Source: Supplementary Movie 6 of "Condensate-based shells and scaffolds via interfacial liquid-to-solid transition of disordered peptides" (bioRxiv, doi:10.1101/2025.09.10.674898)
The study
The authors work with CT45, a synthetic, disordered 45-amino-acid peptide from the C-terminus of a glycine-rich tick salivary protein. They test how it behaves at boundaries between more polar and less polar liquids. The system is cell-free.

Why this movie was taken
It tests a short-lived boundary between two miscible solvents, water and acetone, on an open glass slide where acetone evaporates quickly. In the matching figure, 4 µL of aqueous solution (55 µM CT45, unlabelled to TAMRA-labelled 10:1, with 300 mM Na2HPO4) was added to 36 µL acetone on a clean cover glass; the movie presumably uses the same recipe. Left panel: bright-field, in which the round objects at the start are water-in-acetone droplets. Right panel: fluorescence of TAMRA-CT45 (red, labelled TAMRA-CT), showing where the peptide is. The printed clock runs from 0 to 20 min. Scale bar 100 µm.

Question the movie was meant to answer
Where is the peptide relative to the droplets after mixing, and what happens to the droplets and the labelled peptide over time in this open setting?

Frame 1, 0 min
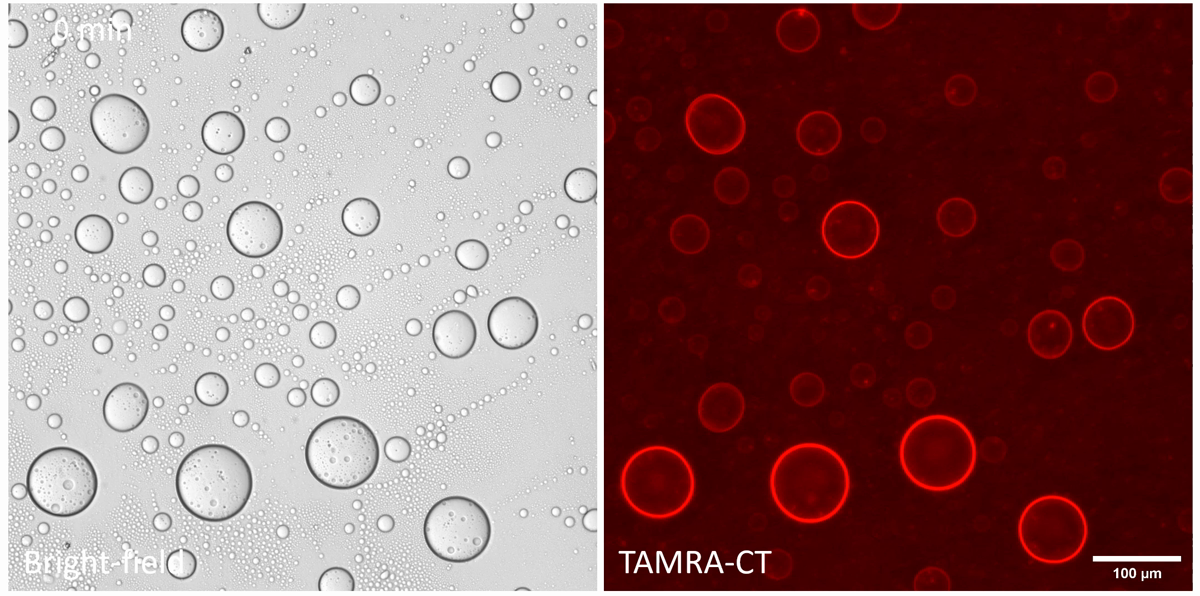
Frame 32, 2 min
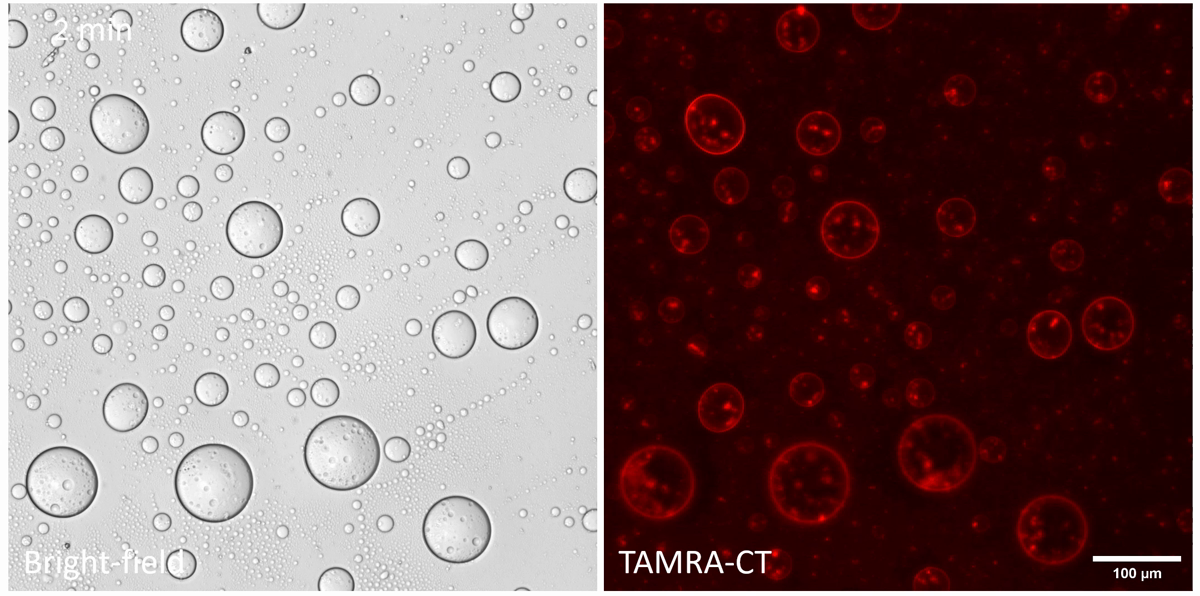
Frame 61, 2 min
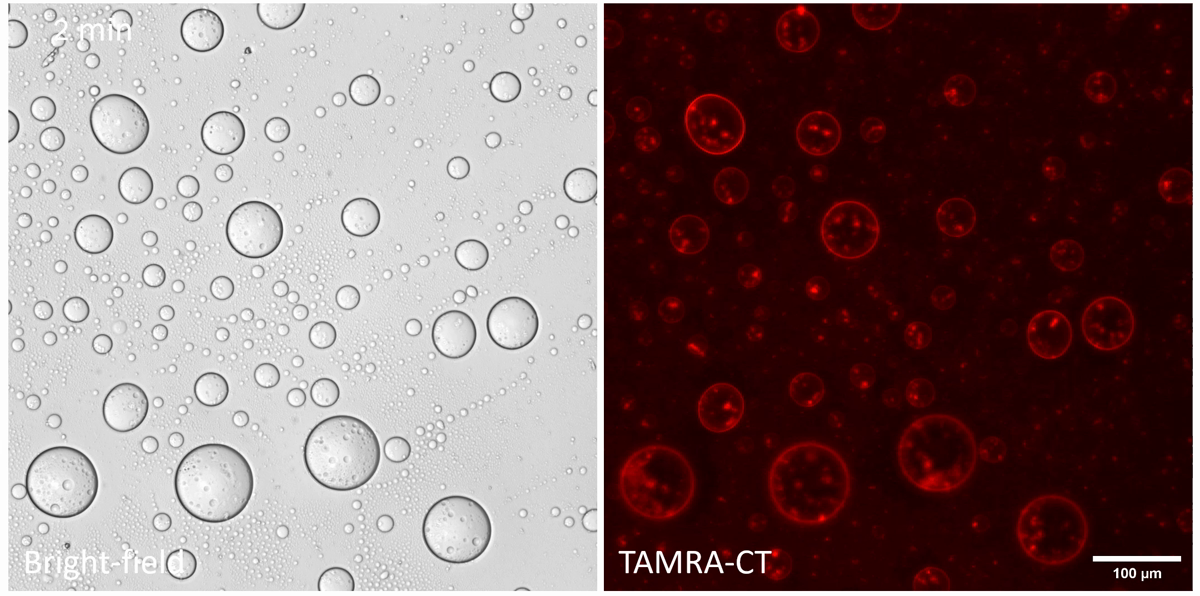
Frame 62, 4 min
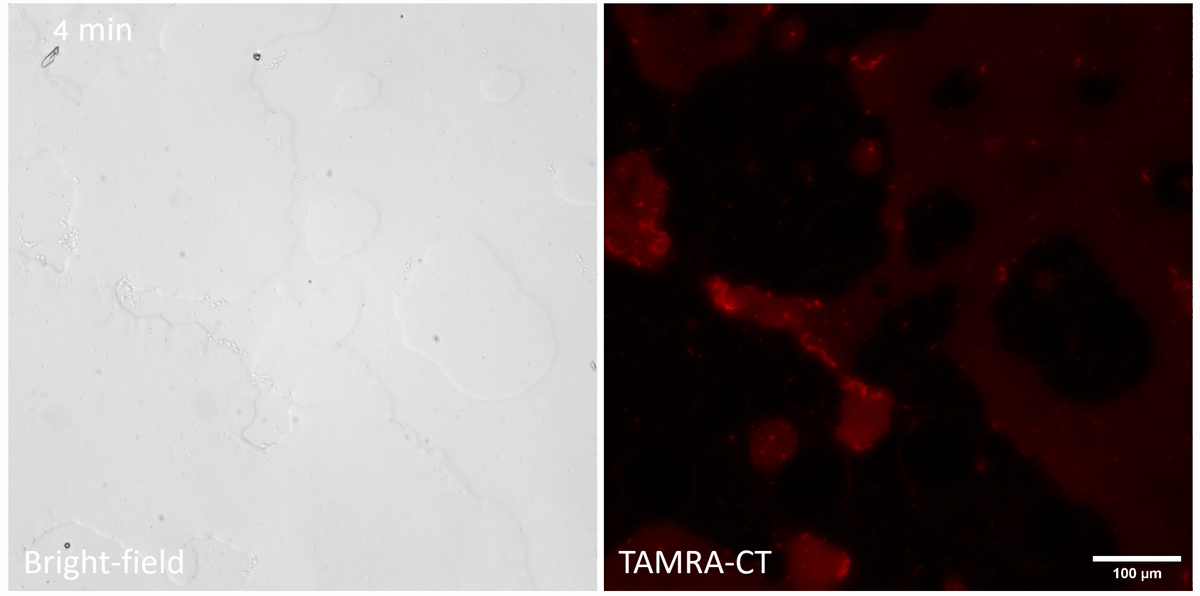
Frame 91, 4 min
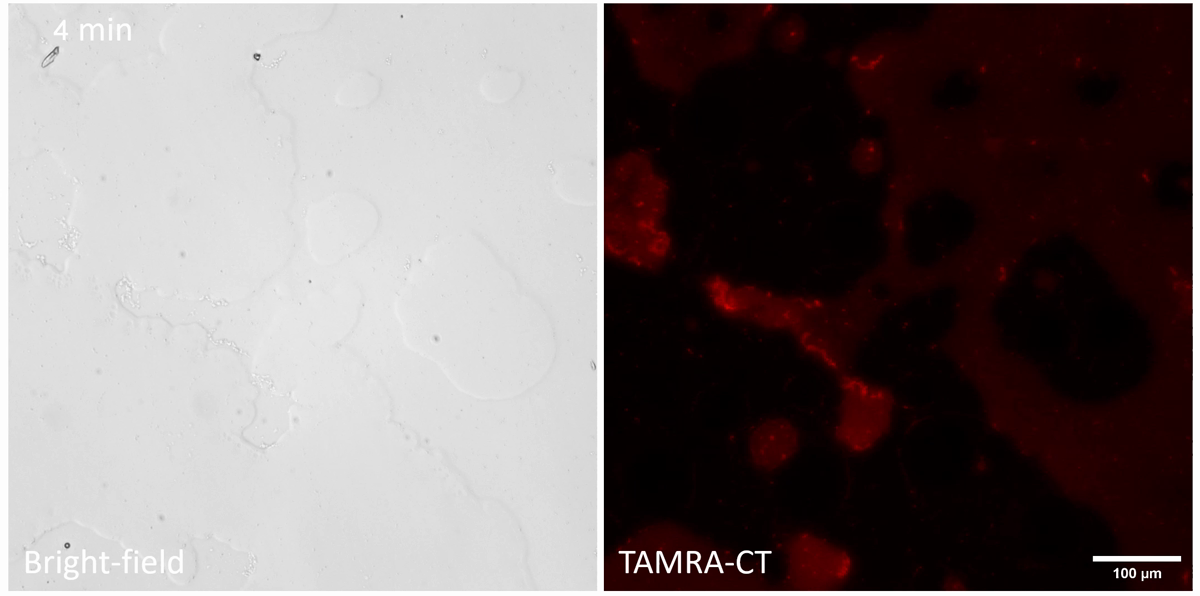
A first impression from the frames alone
Each large droplet leaves a lasting peptide-free print on the glass. Seen: dark discs at 6 to 20 min lie where nearly all the larger 0 min droplets sat (the notes count 17 or 18 of 19), including a small disc matching a droplet only about 25 to 30 µm across. The discs persist through the 4 min drained stage, the later rewetting, and 14 min of flow that carries particles across them. Inference: a droplet resting on the glass shielded it, and CT45 adsorbed only around it. The prints would then record the droplet contact map, so a vanished solvent boundary would have patterned a peptide layer. An unexplained point is that the bare discs do not fill in afterwards, although liquid containing peptide lies over them. Adsorption may need acetone-rich liquid, or little free peptide may remain.

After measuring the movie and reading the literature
Vanished droplets leave peptide-poor prints on glass
In one field of one open slide, after water-in-acetone droplets vanish, a stationary haze of labelled tick peptide is dimmer in round spots where most of the larger droplets had been, and as a group these spots do not fill in over the next 14 minutes.

What could not be tested comes first: nobody rinsed this slide or imaged it in section, so a peptide coat bound to the glass is an inference, and so is its cause. There is one field with 11 separate images.

The observation itself holds. After the droplets are gone in bright-field, a dim red haze shows dark discs at 26 of 29 scorable droplet sites at 6 min and 23 of 29 at 20 min, judged against random discs. Sliding the droplet map across the haze gives its best match at zero shift, or within 6 px at 20 min. Smaller droplets left weaker prints, 23 of 33. Over 14 min clumps drifted 34 px while the dim pattern moved about 1 px; followed singly, 8 of 15 prints stayed exactly in place and the other 7 could not be tracked reliably. As a group the discs did not fill, ratio 0.44 to 0.42, although 9 of 29 rose and 7 fell.

The first reader proposed that each droplet shielded the glass while peptide adsorbed around it. This remains the best account, at about 50%. In a second run of the recipe, the surrounding liquid starts brighter than the droplets and the droplet sites are dark at 66 s. Earlier work by the group says that C-terminal condensates wet glass and that PVA stops them; this paper also uses PVA against adsorption.

Two measurements go against it. In this movie the droplets are brighter than their surround at 0 and 2 min, 29 of 29, perhaps because of shell light from out of focus. And between 4 and 6 min, with the droplets gone, the haze rose around all 29 sites and more outside than inside at 22. A coat that was dim while drained could explain that; so could late deposition that avoided altered glass. The sites were already darker at 4 min in 25 of 29 cases, but mostly by 1-4 grey levels, and display scaling is unknown.

The paper says shells broke, 'leaving behind fragments'. The prints are in its published movie but not described in the passages or figures I read; the covered-well figures show cavities in thick networks instead. Water droplets as temporary masks are established in breath-figure films. What remains new is a peptide haze that keeps the map of droplets formed between miscible solvents: a new case of a known kind. Rinsing, TIRF, PVA-coated glass and fresh labelled peptide would separate masking from surface memory.

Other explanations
1. Late deposition onto a surface altered by droplets (salt, wettability, residue), about 27%. For: greater rise outside than inside at 22 of 29 sites after droplets vanished. Against: 25 of 29 sites are already darker at 4 min, though by few grey levels; 27 of 29 interiors also gained. Untested.
2. Breaking or spreading shells stripped or redistributed an existing coat, about 14%. For: bright rim arcs; breakage reported. Against: prints keep roughly the original radius, while the 4 min dark lobes spread well beyond it. Not excluded.
3. Residual liquid pockets or dissolved-peptide haze, about 5%. Against: dim pattern moves 1 px while clumps move 34; no BF edges. No z-sections.
4. Optical, display or registration artefact, about 2%. Against: random-disc and shift nulls. Unknown scaling affects levels between times more than ratios within one image, but an offset or clipping could distort the low 4 min ratios.
5. Bleaching, about 2%: no reason to follow droplet outlines.

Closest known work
Nearest in mechanism, opened in passages: PMC4584288, breath-figure review. Water droplets in evaporating solvent act as templates, solute precipitates around them, round holes remain; water-miscible THF is also used. Same: droplet as temporary mask. Differs: self-standing polymer film and condensed droplets.
Nearest in material, opened in passages: PMC11794139, same group, tick GRP. C-terminus condensates wet glass, PVA prevents it. Differs: aqueous drop, no acetone, no negative droplet prints in the passages read.
What is left as new: a peptide haze holding the positions of droplets formed between two miscible solvents, persisting at least 14 min under moving liquid, in one field.
Not opened, seen only as search results: PMC10091834 (breath figures as dynamic templates), PMC4464460 (polymer blend lithography), PMC11073048 (hole-mask protein patterning). No identical case appeared in the 10 searches, which cover openly licensed titles and abstracts only.

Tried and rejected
First overlay was misaligned between panels; replaced by a ring-based fit. Two scripts returned no output; rerun in lighter form. Expected the surround to be brighter than droplets at 0-2 min in this movie: it came out the opposite way, 29 of 29. Tracking single prints worked for only 8 of 15. BF disc contrast after 4 min: none, but the same measure gave only 0.030 with droplets visible at 0 min, inside its null spread of 0.032, so this absence is weak evidence; by eye no droplet is visible in BF. Consistent fill-in: none as a group, but 9 of 29 ratios rose and 7 fell. Movie 7 and Supplementary Figures 10-11 rejected as replicates. No contact angle derived, because print edges are gradual.

